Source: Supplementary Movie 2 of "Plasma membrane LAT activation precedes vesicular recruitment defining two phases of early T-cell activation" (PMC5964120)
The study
The authors image human Jurkat T cells during activation through the T-cell receptor. They ask how two pools of the signalling adapter LAT, one at the plasma membrane and one in intracellular vesicles, contribute to signalling microclusters.

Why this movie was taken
To follow a reporter of activated LAT together with a vesicle marker in one live cell dropped onto a stimulatory coverslip (coated with anti-CD3 antibody). Grb2-Apple marks Grb2, an adapter that binds phosphorylated LAT. Halo-VAMP7 (panel label; the main figure legend says emerald-VAMP7) marks vesicles that partly overlap with intracellular LAT. TIRF microscopy shows only signal within about 100–200 nm of the coverslip-facing surface. Top left: merge ("All"); top right: Grb2 in grey; bottom left: VAMP7 in grey; bottom right: empty. In the merge Grb2 appears red and VAMP7 green, although the supplementary caption gives the opposite colours. The clock runs from 0 to 5 min 41 s. Scale bar 5 µm.

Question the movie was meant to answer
When and where do the Grb2 and VAMP7 signals appear at the coverslip-facing surface, and how does each change over time?

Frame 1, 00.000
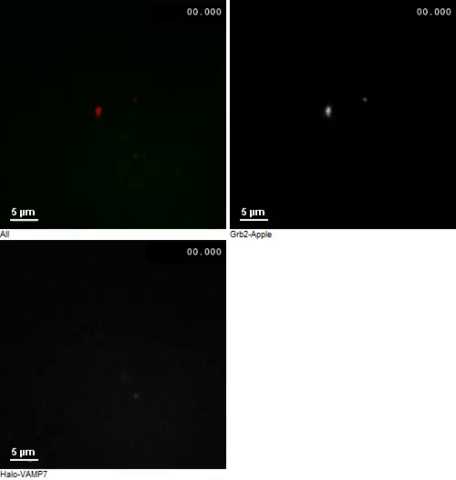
A Jurkat T cell is just meeting a surface that imitates an antigen-presenting cell. Anti-CD3 on the coverslip engages the T-cell receptor. From other work, Lck then phosphorylates the receptor's ITAMs, ZAP-70 docks there and phosphorylates tyrosines on LAT, and Grb2 binds these through its SH2 domain. Grb2 is otherwise largely cytosolic, so concentrated Grb2 at the membrane reports phosphorylated LAT, though not exclusively. LAT sits both in the plasma membrane and in intracellular vesicles; VAMP7, a vesicle SNARE involved in docking and fusion, marks compartments that partly overlap the vesicular pool. The experiment asks whether those vesicles reach the contact in time to supply the first microclusters, or arrive after they form.

At time zero the cell has no spread footprint. Grb2 is concentrated in one bright, elongated spot about 1–2 µm long and a dimmer one some 7 µm away, probably where membrane protrusions first touch the antibody and signalling has begun; fluorescent debris cannot be excluded from one frame. VAMP7 is almost absent from the TIRF layer: two faint spots lie about 7 and 10 µm from the nearest Grb2 spot. Both stand above background, so they are probably isolated vesicles in other parts of the cell that touch down, or debris, but neither can have fed the two visible Grb2 sites. More VAMP7 vesicles may exist deeper in the cell, where TIRF cannot detect them.

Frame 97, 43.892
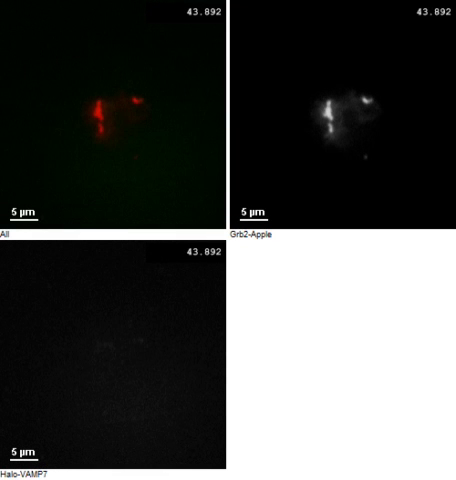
The T cell is enlarging its contact and building phosphorylated-LAT signalling sites from the first touch points, which argues against the debris reading. The main Grb2 site lengthens into a broken chain about 6 µm long, and the second grows into a short curved patch. Growth is slow for about 20 s, then faster after 28 s. A diffuse Grb2 haze spreads between the two sites, probably cytosolic Grb2 carried into the TIRF layer as the membrane flattens; the much brighter clusters suggest local recruitment. In other work, signalling through LAT and SLP-76 drives the actin polymerisation behind such spreading.

VAMP7 lags clearly. Its two starting spots fade by 7 s, and for about half a minute no vesicle is detectable at either main Grb2 site. From about 35 s faint VAMP7 puncta flicker at the chain, and at 39–44 s at the second patch, each lasting only a few seconds. They exceed the background and come and go while Grb2 there stays bright, so they are probably vesicles briefly sampling the contact rather than bleed-through. The first Grb2 recruitment therefore proceeds without visible vesicles, consistent with use of plasma-membrane LAT. A small, separate Grb2 spot emerges from about 28 s within half a micrometre of where the brighter VAMP7 spot had been; perhaps a protrusion touches there, but a link is unproven.

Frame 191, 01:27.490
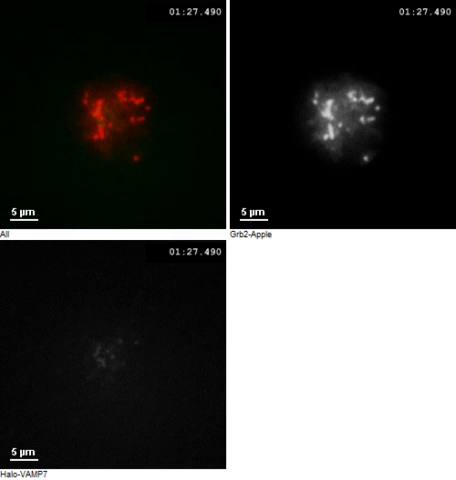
The T cell turns its scattered touch points into one continuous contact, about 14–16 µm across, and assembles new signalling clusters as it spreads. Grb2 gathers at several fresh sites: beside the main chain by about 58 s, below the second patch by 65 s, and near the outer edge by 78–87 s. Older clusters mostly hold position, probably anchored through receptors bound to immobilised antibody. The separate Grb2 spot brightens and the spreading footprint reaches it, supporting early protrusion contact.

VAMP7 vesicles now begin staying in the TIRF layer. The early flickers die away around 55–60 s, although Grb2 there remains bright; sustained signal returns from about 62 s, and by 87 s a loose group of puncta lies mainly around the main Grb2 chain. One sits in the chain's gap. Another appears at the second touch point at 69 s and holds its place to the end of this interval, which suggests docking beside a cluster that formed over a minute earlier. Several bright Grb2 clusters, especially peripheral ones, lack VAMP7, arguing against simple bleed-through. Lasting vesicle signal therefore follows cluster formation, perhaps delivered along microtubules, though membrane flattening could also expose the vesicles. Fusion is not shown.

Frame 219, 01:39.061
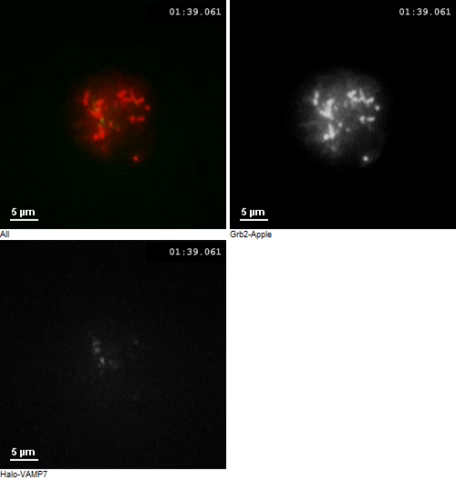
The T cell keeps spreading without slowing while its established signalling clusters stay in place. The Grb2 haze advances about 1 µm at parts of the margin, widening the contact to roughly 17 µm, and its area grows slightly faster than in the previous 20 s, probably through continued actin-driven protrusion. The main chain and second patch barely move, as expected for LAT complexes tethered to antibody-held receptors. The lower end of the chain becomes less bar-like, while small, weak Grb2 sites persist between the two large groups.

Many VAMP7 vesicles behave differently: the puncta rearrange within seconds, some fading as others brighten. By 99 s the strongest lie in the gap of the main Grb2 chain and along its upper segment, which suggests vesicles moving through or pausing near existing clusters. Axial movement in and out of the TIRF layer could look the same. The punctum at the second patch stays put. A new one appears on the separate Grb2 spot at 90 s, is strongest at 95–97 s and has dimmed by 99 s. Grb2 there changes little over those seconds, so this is a brief vesicle visit rather than bleed-through. Neither fusion nor LAT delivery is demonstrated.

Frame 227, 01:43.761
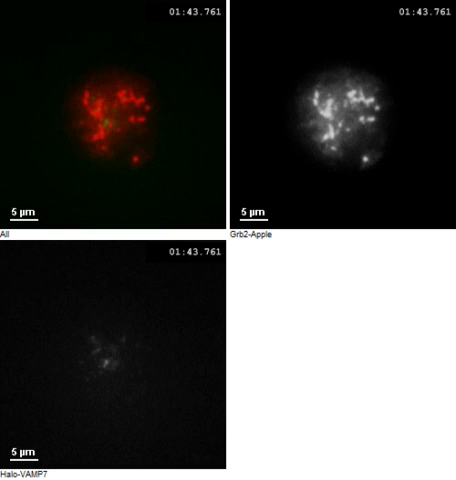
The T cell's vesicle pool is reorganising beneath a signalling pattern that hardly changes. VAMP7 puncta now lie closer to the middle of the contact: the brightest forms a cluster 2–3 µm across on the inner side of the gap in the main Grb2 chain, with fainter, partly elongated signals around it. If the brightest punctum is the same vesicle as at 99 s, it moved just under 1 µm in 5 s, slow enough for interrupted microtubule transport, but its identity is unproven. The elongated shapes could be tubular endosomes, vesicles moving during exposure or close neighbours. The punctum on the separate Grb2 spot is gone while that Grb2 cluster is undimmed, so the visiting vesicle has left or fused without visibly changing the cluster. The blank VAMP7 signal near 101 s lacks even background, so it is a missing exposure; earlier fadings kept their background and are real.

Grb2 clusters stay fixed, consistent with anchored LAT complexes, while the cell goes on spreading: its footprint gains roughly a tenth in area. A small Grb2 spot sharpens from the haze beyond the chain's lower end and persists, without clear VAMP7 there, so local assembly need not involve a visible vesicle.

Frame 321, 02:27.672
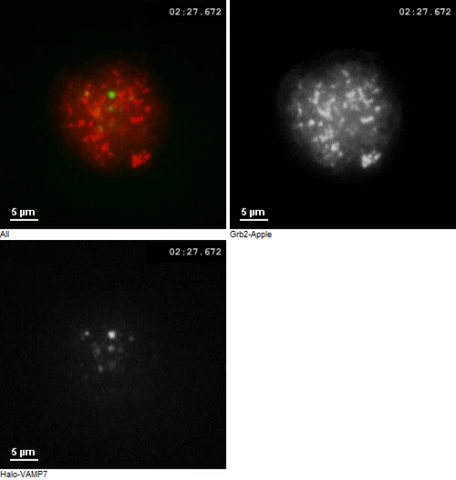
The T cell keeps spreading steadily and assembles a second wave of signalling clusters, as advancing membrane presumably brings fresh receptors onto the antibody. The Grb2 footprint widens from about 17 to 22 µm, and small clusters appear in newly covered membrane from about 118–124 s. The separate spot grows in place into a lobed patch 3–4 µm across, mostly by 131 s. The main chain and the curved patch hold position but become more broken and lose contrast while the lobed patch brightens. That difference between sites points to turnover of individual LAT complexes rather than uniform dimming.

VAMP7 vesicles gather more centrally. After a faint spell, a round signal over 1 µm wide brightens between the two original Grb2 groups from about 113 s and persists, drifting about 2.4 µm outward. It could be a large endosome or grouped vesicles; its persistence gives no sign of full fusion. At 122–127 s it is elongated, then moves away from a smaller punctum left nearly 2 µm behind, as if a vesicle had budded off or two neighbours had parted. Another punctum settles beside a Grb2 cluster beyond the chain's upper end from about 129 s. About half of the VAMP7 puncta now lie on Grb2-rich spots, roughly twice the chance expectation, though the lobed patch lacks lasting VAMP7.

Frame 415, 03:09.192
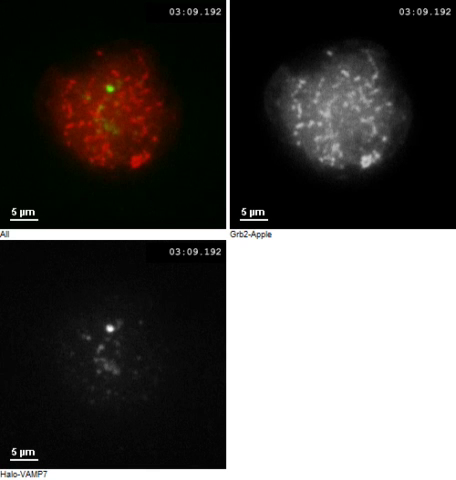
The T cell is still spreading, but its signalling output is now divided among many small sites. The contact widens gradually from about 22 to 26 µm, with two broad lobes separated by a notch. New Grb2 puncta form toward the advancing margin, including a string in one lobe from about 168 s, while the outermost 2–3 µm stays mostly cluster-free, suggesting newly covered membrane where signalling has yet to assemble. Older central clusters shrink or fade although the haze around them stays about as bright, so they are probably losing bound Grb2 through LAT dephosphorylation or release rather than simply bleaching or being masked. The lobed patch persists.

VAMP7 increases mainly in the centre: from about 168 s, dim, partly elongated signals collect where Grb2 clusters are sparse, probably endosomes near the surface, while fainter puncta scatter outward. The brightest structure persists, drifting about 1 µm outward without a matching Grb2 cluster. The smaller punctum that had been left behind it now sets off, covering about 3.5 µm in 21 s, over the upper part of the main chain and toward the notched lobe. That average of 0.2 µm/s is compatible with interrupted microtubule transport. It is brightest over the chain near 161 s and gone by 173 s; without a visible fusion burst, that could be fusion or departure from the TIRF layer. The punctum beside the Grb2 cluster stays for over 45 s, suggesting docking.

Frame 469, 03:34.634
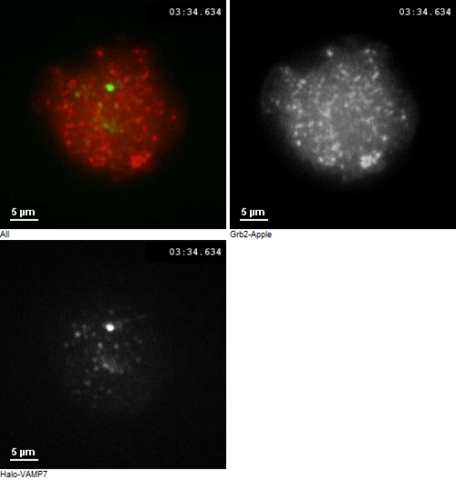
The T cell is nearing the end of its spreading and converting elongated signalling clusters into smaller, rounder ones. The contact widens only from about 26 to 28 µm, and a few new Grb2 puncta assemble in the recently covered membrane, including the lobe beside the notch and the opposite margin. Further in, Grb2 bars and chain segments gradually break into dots or fade into the haze, largely in place. That favours local disassembly, probably LAT dephosphorylation or loss of Grb2 binding, over inward transport; the central haze does not dim, so bleaching is unlikely to be the main cause. The lobed patch and the isolated spot near the notch persist, so turnover is uneven.

VAMP7 vesicles become more numerous rather than more dispersed: detectable puncta rise from about 30 to 45, while their average distance from the centre stays between 5 and 6 µm. Several lie toward the notched lobe, and the central elongated signal becomes more diffuse. New entry into the TIRF layer explains this better than net outward transport. The brightest structure has nearly stopped drifting and stays bright, perhaps tethered without full fusion. Most outer Grb2 clusters still lack visible VAMP7, so later vesicle arrival does not map simply onto cluster formation.

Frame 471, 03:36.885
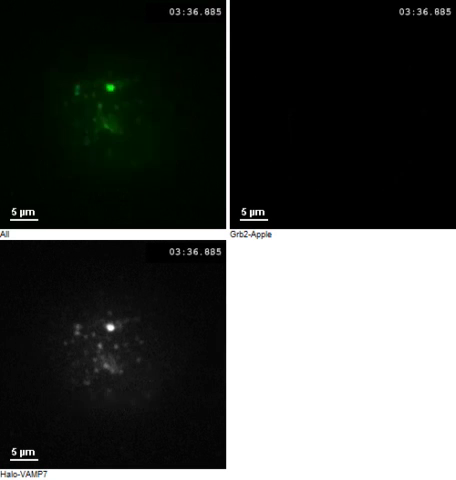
The T cell's signalling pattern cannot be read at this moment. The Grb2 signal vanishes completely within 2.3 s, including the diffuse haze and the persistent lobed patch, while VAMP7 still shows the cell attached. Dephosphorylation of LAT could release Grb2 from clusters, but it would leave cytosolic Grb2 as haze, so this is almost certainly a missing Grb2 exposure rather than signal shutdown.

The VAMP7 compartments largely keep their arrangement. The brightest structure stays within a few tenths of a micrometre and remains compact, consistent with tethering and giving no sign of fusion. The central elongated signal persists and looks slightly more distinct, perhaps tubular endosomes or closely packed vesicles. Toward the notched lobe, two puncta about 1 µm apart now stand out where one dominated before; a short vesicle movement or a small axial shift could explain this, and it is too slight to call new delivery.

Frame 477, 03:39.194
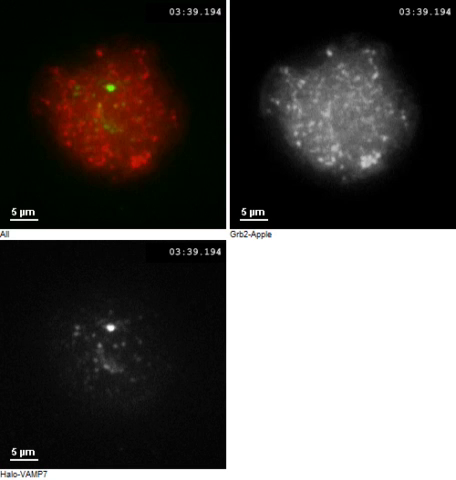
The T cell has kept its signalling pattern: Grb2 returns with its haze, a contact about 28 µm across, the notch and the lobed patch all in place. Rebuilding so many clusters at the same sites within 2.3 s is implausible, so this confirms that the blank was a missing exposure. LAT phosphorylation therefore probably continued throughout, in complexes held in place by antibody-bound receptors.

VAMP7 compartments change only subtly. The brightest remains compact and has no matching Grb2 cluster, still favouring a tethered or stalled compartment over full fusion. The pair toward the notched lobe persists, supporting two distinct vesicles. The central signal now reads as a curved band about 5 µm long, perhaps a tubular endosome or aligned vesicles. A punctum at its upper end lies beside a remnant of an elongated Grb2 cluster, but most outer clusters have none, and this proximity does not show LAT delivery.

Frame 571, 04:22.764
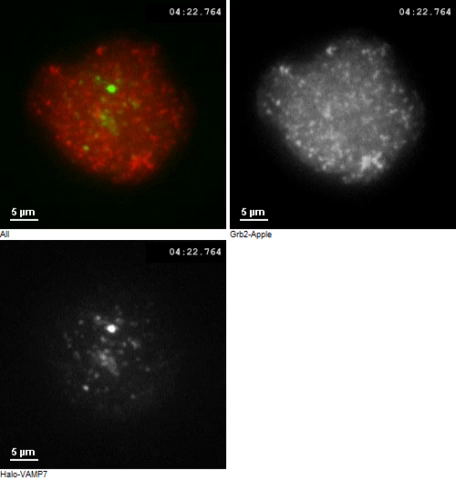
The T cell has almost finished spreading and is remodelling its signalling sites in place. The contact widens only from about 28 to 30 µm, while inner Grb2 clusters lose contrast. The central haze does not brighten, so the loss is better explained by LAT dephosphorylation or Grb2 release than by extra cytosolic Grb2. Signalling continues at the edge: a short row of Grb2 puncta assembles just outside the lobed patch, mainly after 240 s. The patch itself loosens into a branched cluster, and the spot near the notch becomes hooked, without either leaving its site.

VAMP7 compartments are most mobile now. One of the pair toward the notched lobe is lost by 221 s; the other brightens sharply at 224–228 s, stretches into a row reaching toward the brightest compartment by 231 s and disperses by 237 s. A curved, thread-like signal about 3 µm long lies on that compartment's other side from about 228 to 249 s and shifts outward. These shapes suggest tubular endosomes or vesicles strung along microtubules. The central band reorganises into a broader, elongated patch. A punctum appears by 242 s about 8 µm from the centre, between the notched lobe and the lobed patch; it brightens and stays put for at least 20 s, suggesting docking. The brightest compartment remains compact and nearly stationary. The new peripheral Grb2 sites still lack clear VAMP7, so their assembly needs no visible vesicle arrival.

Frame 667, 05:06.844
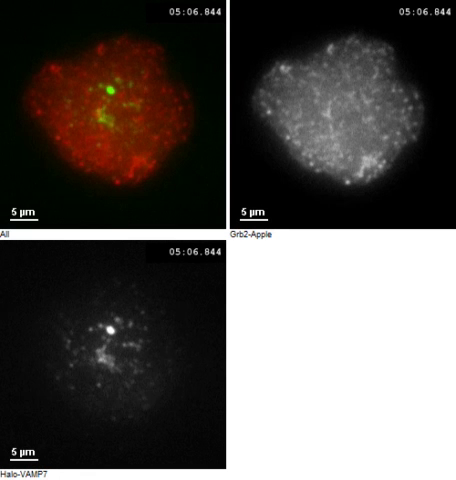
The T cell has reached its full spread and is now consolidating the contact. Its width stays near 30 µm, but the margin becomes more angular, with a shallow indentation opposite the notched lobe, so protrusion and retraction are probably close to balance. Grb2 puncta now sit almost at the edge, where the cluster-free rim used to be: with little new membrane advancing, LAT phosphorylation appears to have caught up. The row outside the lobed patch thins, leaving one bright punctum at the margin from about 284 s. The patch itself grows more diffuse in place, and inner clusters keep losing contrast while the haze holds nearly steady, consistent with continued dephosphorylation or Grb2 release.

The brighter VAMP7 compartments remain central, while dimmer puncta become more numerous and reach about 10 µm out, still short of the rim. The punctum that seemed docked held its place for about 32 s and is gone by 277 s, so any docking was temporary; fusion or withdrawal remains possible. Other puncta brighten toward the notched-lobe side around 291–300 s, then dim. The brightest compartment barely moves. The central patch becomes irregular and by about 300 s extends a thin process toward it, suggesting clustered or tubular endosomes. Peripheral Grb2 sites still form without obvious VAMP7.

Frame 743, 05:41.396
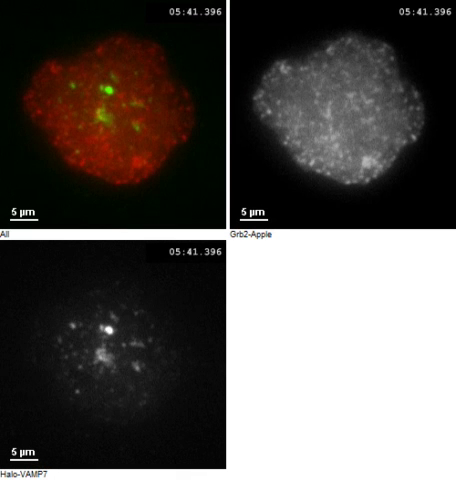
The T cell has stopped spreading and holds a mature contact, with LAT signalling concentrated at its rim and VAMP7 compartments nearer its centre. Its width stays near 30 µm while small Grb2 puncta line much of the edge. The lobed patch contracts in place into a rounder, blurrier cluster and the bright punctum beyond it dims, so LAT complexes probably still turn over where they formed.

VAMP7 vesicles keep reaching the TIRF layer. A thin process from the central patch toward the brightest compartment stays visible to about 330 s, then weakens as the patch compacts. A cluster brightens about 6 µm from the central patch, away from the notched lobe, by 330 s; a punctum toward that lobe strengthens by 334 s. Both remain at 341 s without clear Grb2 partners, suggesting docking. The brightest compartment barely moves and gains a small neighbour.

Across the movie, Grb2 clusters precede sustained VAMP7 at the same sites by about a minute, with only brief VAMP7 flickers from 35 s, favouring plasma-membrane LAT as their initial source. In other work, immobile plasma-membrane LAT clusters likewise lay mainly peripherally and transient LAT vesicles centrally, appearing after about 2 min (PMC12071625). VAMP7 marks vesicular LAT only partly, so its later contribution remains untested here.

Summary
A Jurkat T cell reads anti-CD3 through its receptors; from other work, Lck and ZAP-70 then phosphorylate LAT, which recruits Grb2. Here Grb2 concentrates at two touch points at 0 s, and these grow into a chain and a patch by 44 s. The cell spreads without a pause to about 17 µm by 99 s, 26 µm by 189 s and 30 µm by about 263 s, probably driven by actin, then nearly stops. New Grb2 clusters assemble in freshly covered membrane. Clusters stay where they form, presumably held by receptors on immobilised antibody, while inner ones break up and fade, consistent with LAT dephosphorylation or Grb2 release. By 341 s small puncta line the rim.

VAMP7 compartments follow a different course. Apart from two faint spots at 0 s, they flicker at the Grb2 sites from about 35 s, stay from about 62 s, rearrange within seconds, and collect mainly centrally while growing in number. One bright compartment persists from about 113 s. Docking is plausible, but fusion is never shown.

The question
The movie answers timing and place fairly clearly for this one cell, but only partly answers what the vesicles do. Grb2 is clustered at 0 s, while sustained VAMP7 signal appears about a minute later (compare 0 and 99 s). Grb2 clusters then multiply outward as inner ones fade (189, 219 and 341 s). VAMP7 puncta lie on Grb2-rich spots about twice as often as chance predicts until about 190 s, and less markedly later, yet most peripheral clusters never show a vesicle. The overlap could mean vesicles visit clusters, or that the membrane sits closer to the glass there. This order favours plasma-membrane LAT as the first source; separate work found the same sequence of surface LAT clusters, then vesicles (PMC12071625). LAT itself is not imaged, VAMP7 marks vesicular LAT incompletely and TIRF misses deeper vesicles, so a vesicular contribution remains untested.

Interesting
First, a bright VAMP7 compartment stays at the surface for over 3.5 min with no lasting Grb2 partner, drifting about 3.5 µm and then nearly stopping by about 210 s. It may be a tethered endosome held before fusion. Its persistence is clear, its identity is not, and its display is saturated later, which could hide partial release; pH-sensitive VAMP7 plus LAT and endosome markers would test this.

Second, inner clusters fade in place while rim clusters form, so signalling may depend on how recently membrane made contact. The central haze stays nearly constant from about 111 s while inner clusters lose more than half their contrast, which argues against bleaching or masking as the main cause. Photobleaching controls, a LAT phosphorylation reporter and blocking actin after spreading would help.

Third, a VAMP7 spot at 0 s lies within half a micrometre of where a Grb2 spot appears from about 28 s and becomes the long-lived lobed patch; a VAMP7 punctum returns there at 90–99 s. At this site VAMP7 comes first, so a protrusion carrying a vesicle might seed a durable site. Confidence is low because it is one site. Many landing cells, imaged from before contact with membrane and LAT markers, would show whether this recurs.

